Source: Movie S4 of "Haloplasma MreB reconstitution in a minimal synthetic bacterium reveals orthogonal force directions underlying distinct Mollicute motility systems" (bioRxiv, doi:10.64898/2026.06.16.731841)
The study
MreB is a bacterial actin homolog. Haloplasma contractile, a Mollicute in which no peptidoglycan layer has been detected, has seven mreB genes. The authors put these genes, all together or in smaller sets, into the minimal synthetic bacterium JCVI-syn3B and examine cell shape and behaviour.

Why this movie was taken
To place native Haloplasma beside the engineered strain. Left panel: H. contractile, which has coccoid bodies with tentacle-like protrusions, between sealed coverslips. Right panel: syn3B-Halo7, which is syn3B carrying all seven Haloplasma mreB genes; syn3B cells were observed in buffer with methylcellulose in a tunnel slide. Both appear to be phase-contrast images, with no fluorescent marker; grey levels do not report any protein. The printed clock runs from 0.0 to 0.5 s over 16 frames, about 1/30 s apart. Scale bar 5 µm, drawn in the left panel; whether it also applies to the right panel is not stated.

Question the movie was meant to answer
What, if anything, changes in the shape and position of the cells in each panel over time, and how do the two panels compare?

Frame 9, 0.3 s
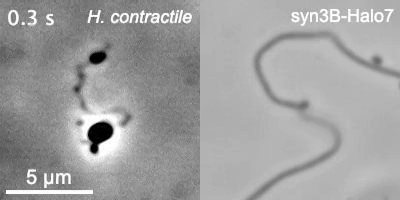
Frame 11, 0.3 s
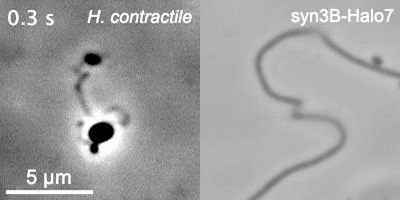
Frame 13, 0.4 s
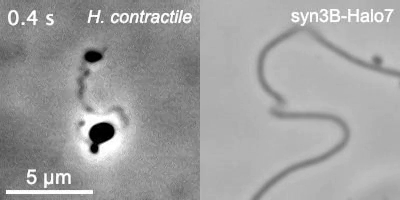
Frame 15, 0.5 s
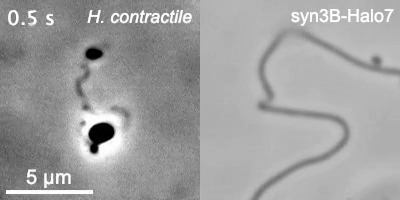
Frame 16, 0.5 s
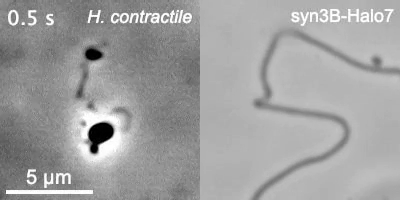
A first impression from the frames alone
The Z-shaped fold travels as a unit: its two reversals stay about the same distance apart. Seen: once the knob opens, the filament shows two sharp reversals joined by a short connector. In frames 11, 13, 15 and 16 the connector is roughly 0.7-0.8 µm long by eye (if the scale bar applies), while the fold moves more than 2 µm toward the loop and the connector's orientation turns. Known: in Spiroplasma, pairs of kinks run along the cell and bound a short domain of changed helicity. Inference: the fold may be a similar kink pair, a short travelling domain with its own curvature or twist. An elastic fold that is simply relaxing would be expected to widen or round off, and this one stays sharp. It is a structure with a preserved size, which the background does not mention.

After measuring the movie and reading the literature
A small fold slides along the cell
In one cell of a minimal bacterium given seven Haloplasma mreB genes, a Z-shaped fold about 1 µm across slides along the thread-like body at about 13 µm/s while keeping roughly the same apparent size; the paper already describes this kind of movement as loop displacement.

What is missing comes first: no focal series, no energy-depleted control for this fold, and no second cell. The shape and motion are seen; the cause is not tested.

The cell is a wall-less minimal bacterium drawn out into a thread by seven Haloplasma MreB proteins. The first reader saw a sharp Z in the thread and proposed that it travels as one piece of preserved size. In this clip that holds for 1 of 1 fold, in all 6 frames where it is resolved. The right panel is an enlarged cut from Movie S5, and the scale bar very probably applies. A blurred-line fit, tested on synthetic folds, gives a connector of 0.97 ± 0.05 µm in frames 11-16, rather than 0.7-0.8 µm, while the fold moves 2.0 µm across the field and its connector turns by about 36°.

Is the fold passing through the cell, or swept sideways with it? The arm between an attached dot and the fold shortens from 16.5 to 9.2 µm and the other lengthens from 10.9 to 16.8 µm. It passes along the body at about 13 µm/s. The balance fails early, when up to 2.6 µm of contour is missing; I infer that this part is hidden in depth.

Beyond the clip the size is looser. The same fold measures 0.81-0.84 µm stalled and 1.03-1.07 µm flattened, then opens into an ordinary bend once a bend travelling the other way has reached it. An earlier fold in this cell moved the other way and measured 0.80 ± 0.02 µm, but in 6 of its 7 measured frames it was stalled. The apparent repeat in Movie S3 is the same cell.

The best reading is a small loop seen from the side. The authors say so: loop displacement is their type IV movement, in 18.4% of 87 cells, and Fig. 6A draws this Z with its connector labelled 'Loop'. Their model sends a patch of preferred curvature along an elastic rod, close to the reader's travelling domain. The Spiroplasma kink pair is not supported: no helix is visible on the arms, so no change of handedness can be seen.

What I did not find in the readable text and figures is loop size. A preserved size would suggest that the MreB ribbon sets the length or curvature of the switched patch, but two folds in one cell, in projection, leave that open. Deciding it needs focal series of many loops, under different tension or drag, and in strains with fewer mreB genes.

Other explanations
1. Spiroplasma-like kink pair bounding a domain of changed helicity, about 5-8%. For: two turning points that travel together at a near-fixed distance. Against: the arms are straight or smoothly curved, with no visible helix whose handedness could switch, and the paper separates the two modes. Twist cannot be read here, so it is not excluded.

2. Passive elastic loop held by twist, self-adhesion or tension, carried by active bends elsewhere, about 10%. For: it stalls for about 10 frames (S5 45-55), and is lost by S5 155-157 after meeting a bend travelling the other way. Against: sustained ~13 µm/s travel while staying sharp. The paper's ATPase mutants do not move (text), but that does not test this fold.

3. Fold fixed in the cell and merely swept by bending: rejected by opposite changes of the arms.

4. Constant length as an optical resolution limit, under 5%: line width about 0.37 µm FWHM against a 0.8-1.0 µm connector.

5. Repeated frames, splice or wrong scale: not supported.

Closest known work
Nearest, opened: source preprint 10.64898/2026.06.16.731841, same cell and same structure, named loop displacement. What is left as new is only a size: about 0.8-1.05 µm in projection, for two folds in one cell.
PMC8432965 (opened, passages): Spiroplasma kinks, boundaries of helix handedness, travel along the cell. Same: a travelling shape change. Differs: helical body, helicity switching. It cites Shaevitz 2005 (not opened); a set spacing of kink pairs there is from memory, a lead only.
PMC9710875 (opened, only references returned; abstract): Spiroplasma MreBs in syn3B give helicity and swimming.
PMC9663586 and PMC13310577 (abstracts only): helical shape, kinking or helicity switching from Spiroplasma proteins in Mycoplasma or syn3B.
Searches for travelling curvature loops in bacteria and for Haloplasma protrusions found nothing closer.

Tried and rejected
The shape alone cannot tell translocation from sweeping, so contour lengths to attached landmarks on both sides were used; these fail to balance at S5 129-135, before the Z is resolved.
S3-IV fits, frames 3-8 (0.63-0.88 µm, errors 1.3-3.2 px), are too poor while one arm is out of focus; S5 fits at frame 59 and 83-91 failed or were ill-determined. None is used for constancy.
S4 frames 1-8 show a knob whose reversals cannot be separated: constancy not tested there.
S3 was first taken as a replicate, then found to be the same cell.
A helix on the arms: looked for by eye, not seen.

